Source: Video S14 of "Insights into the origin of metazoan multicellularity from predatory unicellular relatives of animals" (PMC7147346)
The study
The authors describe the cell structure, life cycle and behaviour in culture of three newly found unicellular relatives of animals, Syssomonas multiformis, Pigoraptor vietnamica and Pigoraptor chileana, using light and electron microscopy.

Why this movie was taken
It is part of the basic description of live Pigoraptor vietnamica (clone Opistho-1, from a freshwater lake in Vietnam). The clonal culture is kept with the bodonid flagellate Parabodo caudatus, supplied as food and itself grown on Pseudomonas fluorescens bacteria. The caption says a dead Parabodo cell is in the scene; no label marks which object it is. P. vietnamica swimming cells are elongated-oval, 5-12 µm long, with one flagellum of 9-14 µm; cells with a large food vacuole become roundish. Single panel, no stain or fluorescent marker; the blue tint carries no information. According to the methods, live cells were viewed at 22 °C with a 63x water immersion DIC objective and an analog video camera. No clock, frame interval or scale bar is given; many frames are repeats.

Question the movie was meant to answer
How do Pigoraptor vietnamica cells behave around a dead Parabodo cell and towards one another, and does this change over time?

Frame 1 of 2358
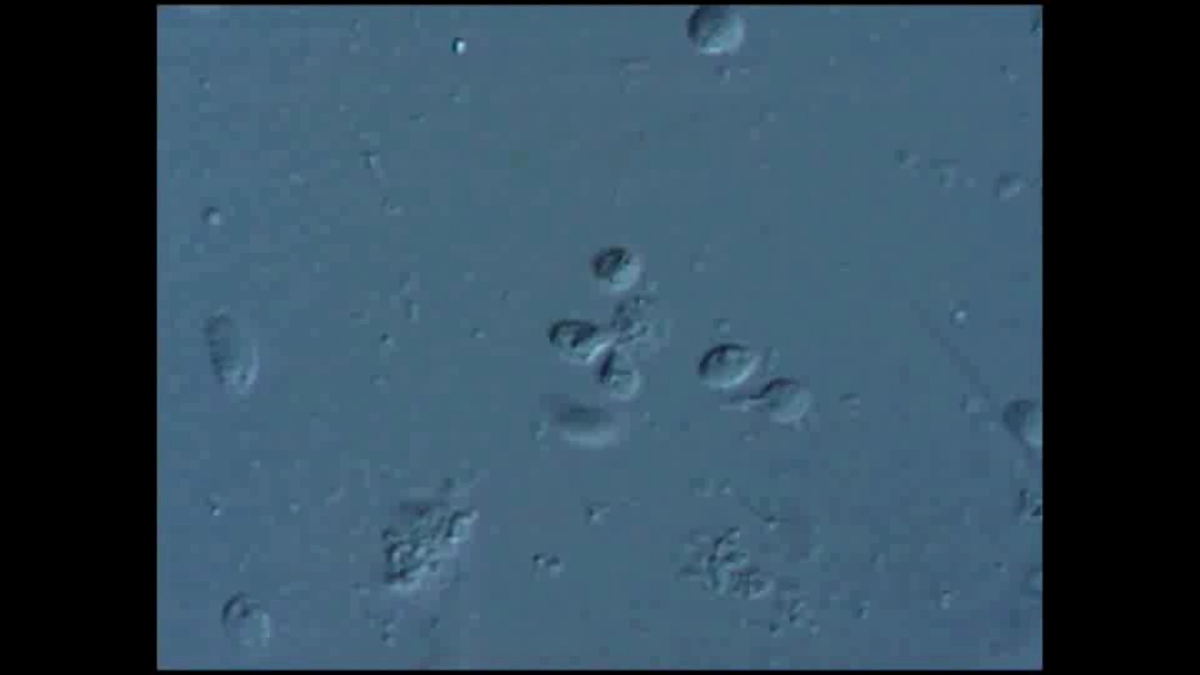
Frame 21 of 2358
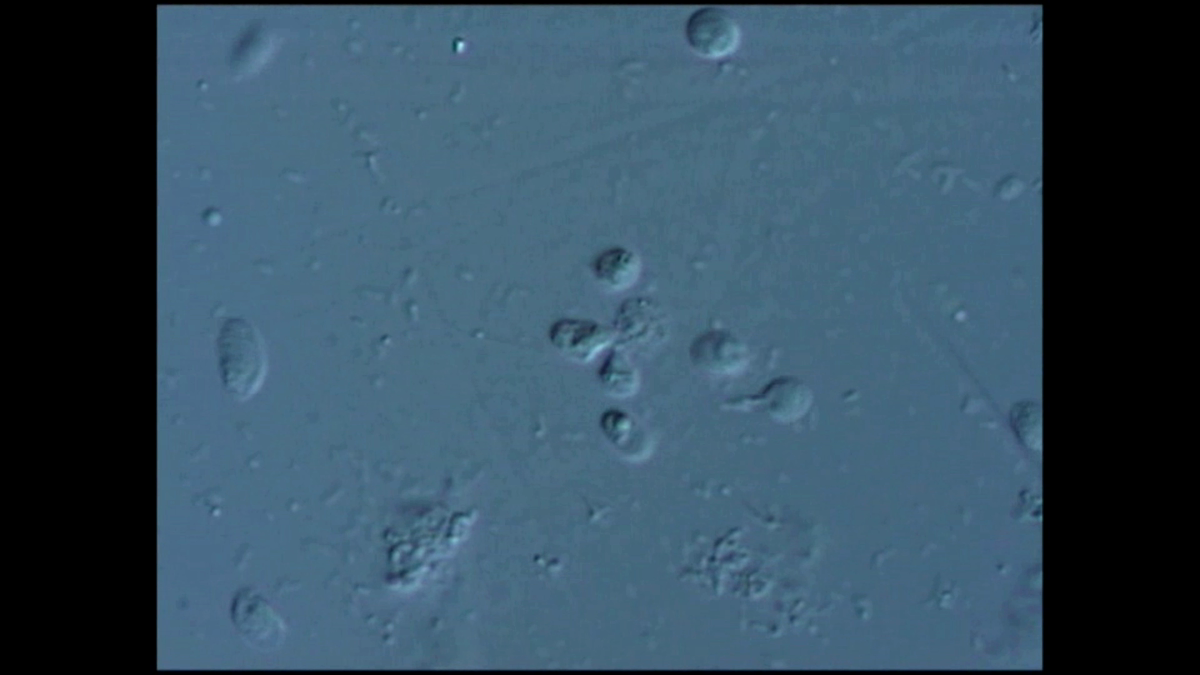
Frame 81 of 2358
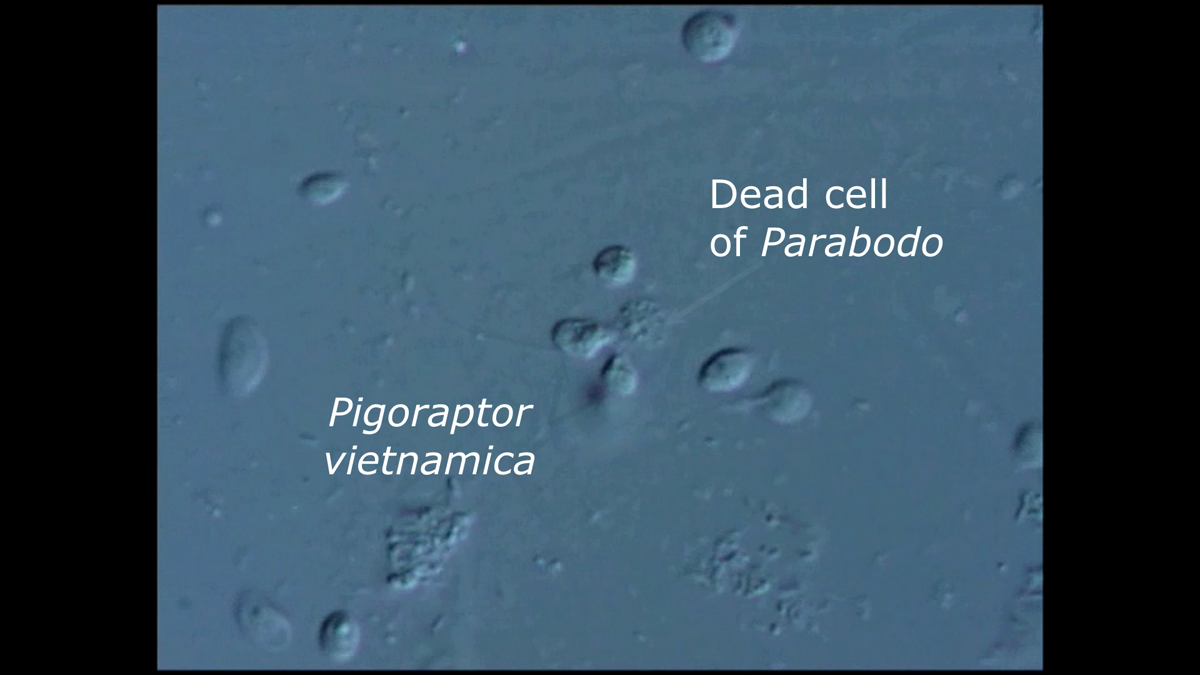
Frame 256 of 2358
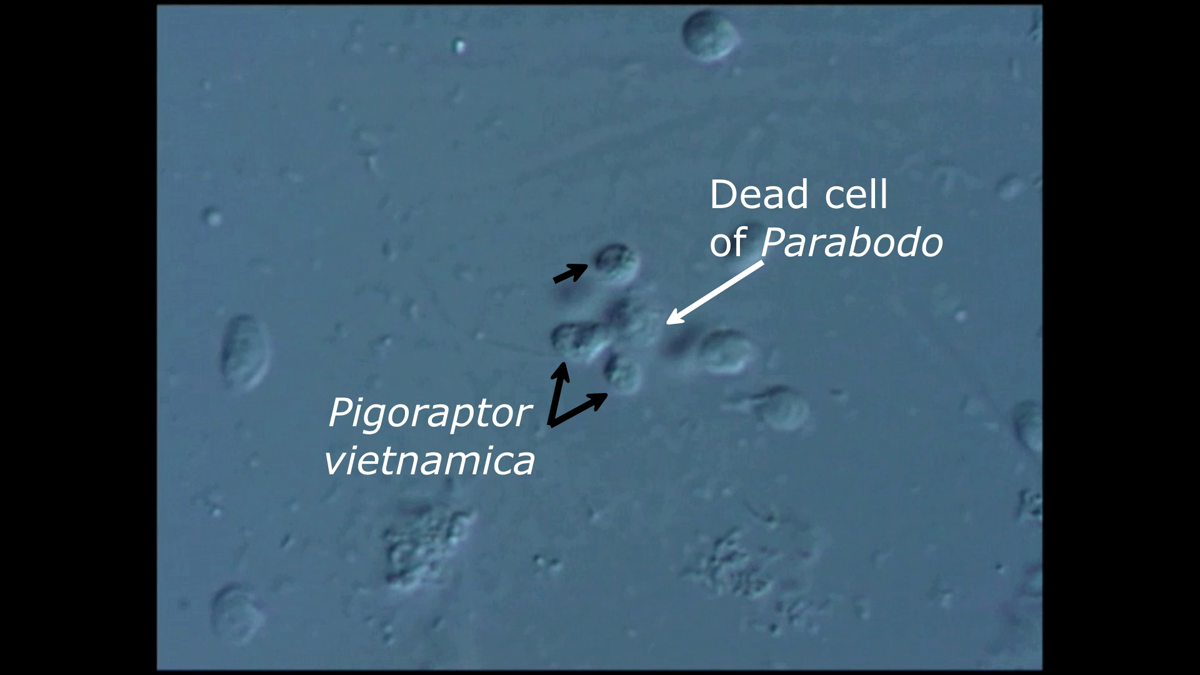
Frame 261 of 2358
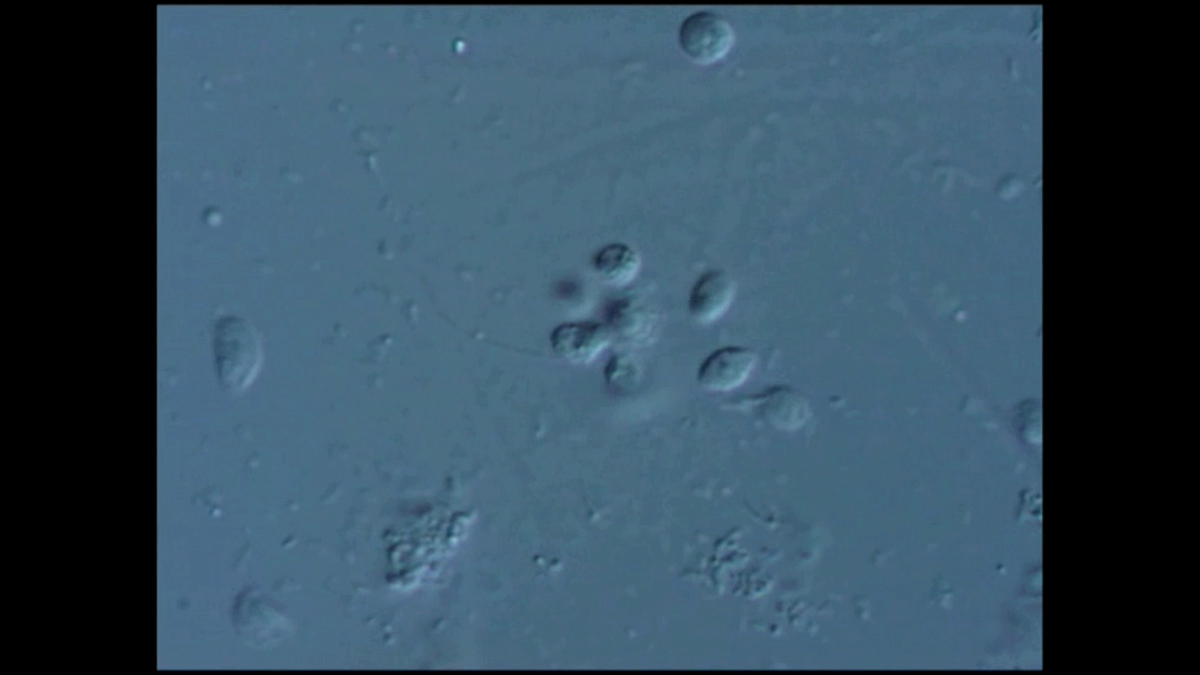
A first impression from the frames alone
One carcass gathers from three to about 25 outlines, and the crowd keeps growing as the visible carcass shrinks. Three cells sit at or near the carcass at the start, about ten outlines surround it by frame 556, about 19 lie in and around the group by 1793, and about 25 after the first join. The surrounding field does not fill similarly. The loose granular carcass, about 10 µm across at first, is by then a small remnant or not distinguishable. If leaking carcass solutes were the only cue, the pull might be expected to weaken as food runs out. Continued growth suggests that feeding cells add a cue, through spilled prey contents, secreted signals or flagellar currents. This is inference, since no gradient was measured and the last step was not watched.

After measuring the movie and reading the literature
Feeding cells crowd a shrinking dead prey cell
Around one dead prey cell, three feeding Pigoraptor cells become a crowd of about 16 while the carcass is eaten away; the paper already reports this gathering and suggests that feeding cells signal, and the movie cannot tell that from leaking food or simple sticking.

What cannot be decided comes first: this movie does not show why the cells gather. Arrival rate could not be measured reliably, no gradient was seen, and no movie offers a bead or a carcass without feeders.

Pigoraptor vietnamica is a swimming single-celled relative of animals that sucks out the contents of larger prey. Three cells are at one dead Parabodo cell at the start. The gathering is real for this carcass. Outlines in a 27 µm circle rise from 6-7 at frame 337 to about 13 at 1021 and 16-18 at 1785, give or take two. Occupied area at the site doubles from 0.24 to 0.48 by frames 901-1200, while five other circles mostly stay below 0.1; the left one reaches 0.16 late. The carcass shrinks from 8-9 µm to about 4 µm and cannot be told apart by 1573.

Two parts of the first reading need narrowing. Most of the increase comes by about frame 1000, with the carcass still visible. From 1573 to 1785 the change is within count error and occupied area is flat. The step to about 23 lies across a cross-fade of two shots (1801-1829) and was not watched.

Some measurements go against a pull that simply fades with the food. Occupied area steps up again, from 0.44 to 0.53, around frame 1500. Inward crossings are highest late, 8 and 8 per 250 frames at 1531-2030, though outward crossings are 7 and 10. Overall 36 crossings are inward and 36 outward, against 0-10 inward at five controls. The tracker misses slow settlers, so this proves neither a rise nor a fall.

The inference that feeders must add a cue does not follow. A crowd is a running total: it can grow under a weakening pull, especially if visitors stay, and punctured prey may leak more as it shrinks. I put prey material plus retention at about 55%, a feeder-released attractant at 25%, chance encounter with sticking at 15%.

The gathering repeats in 1 of 1 other feeding movie opened, of P. chileana: 3 cells become about 11-12 before a join and 16-20 after, then leave a bare remnant. Three further movies do not test it.

The paper already cites this video for joint feeding, says that it seems to attract many other cells, and proposes signaling by the first attached predator; Fig. S1D shows approaching Syssomonas cells. Capsaspora, a related species, moves faster in response to prey proteins. Only the rough counts against carcass size are added here.

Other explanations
1. Feeders secrete an attractant (the paper's own suggestion). For: late crossings and the second step in area with little visible carcass; cells gather several rows out. Against: outward crossings rise equally; nothing separates it from leakage. About 25%.
2. Random encounter plus sticking, no attraction. For: 36 in and 36 out, flattening. Against: 36 inward crossings against 0-10 at controls, although jostling cells at the site inflate the 36. About 15%.
3. Flagellar currents drawing others in: no tracer flow measured. About 3%.
4. Focus, joins or double counting as a full explanation: the cross-fade inflates outlines at 1801-1829, but the rise to about 13 by 1021 is before it. About 2%.
5. Division instead of arrival: none seen in the frames viewed; very unlikely.

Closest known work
Nearest: PMC7147346 (source, opened): same movie, same claim, same proposed feeder signal. Left as new: only my rough counts against carcass size.
PMC12422584 (opened in passages): Capsaspora, another filasterean, moves faster in response to proteins from prey, depending on its own density. Same: prey cue and possible communication. Differs: crawling cells, tested chemically.
PMC13366479 (opened in passages): Ministeria aggregation induced by bacteria, possibly improving feeding; no carcass.
PMC11822879 (opened by word search): scavenging flagellate Orciraptor; no attraction passage found.
PMC7372224 (abstract only, not opened): neutrophil swarms with relayed attractants; an analogy.

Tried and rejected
Raw texture occupancy was swamped by debris and captions; replaced by a check. A check stopped with an error and a check returned nothing; neither used. The carcass zoom in a check was cropped too low; redone in a check. Crossings miss settlers and cannot settle the rate. No clock, so no rates per minute. Searches on protist attraction to dead or shared prey found no closer case than the source paper. Corrected from my first version: the control crossings (0-10, not 0-9), the hand-count net (+6 to +7, not +7 to +9) and the S15 count before its join (about 11-12).

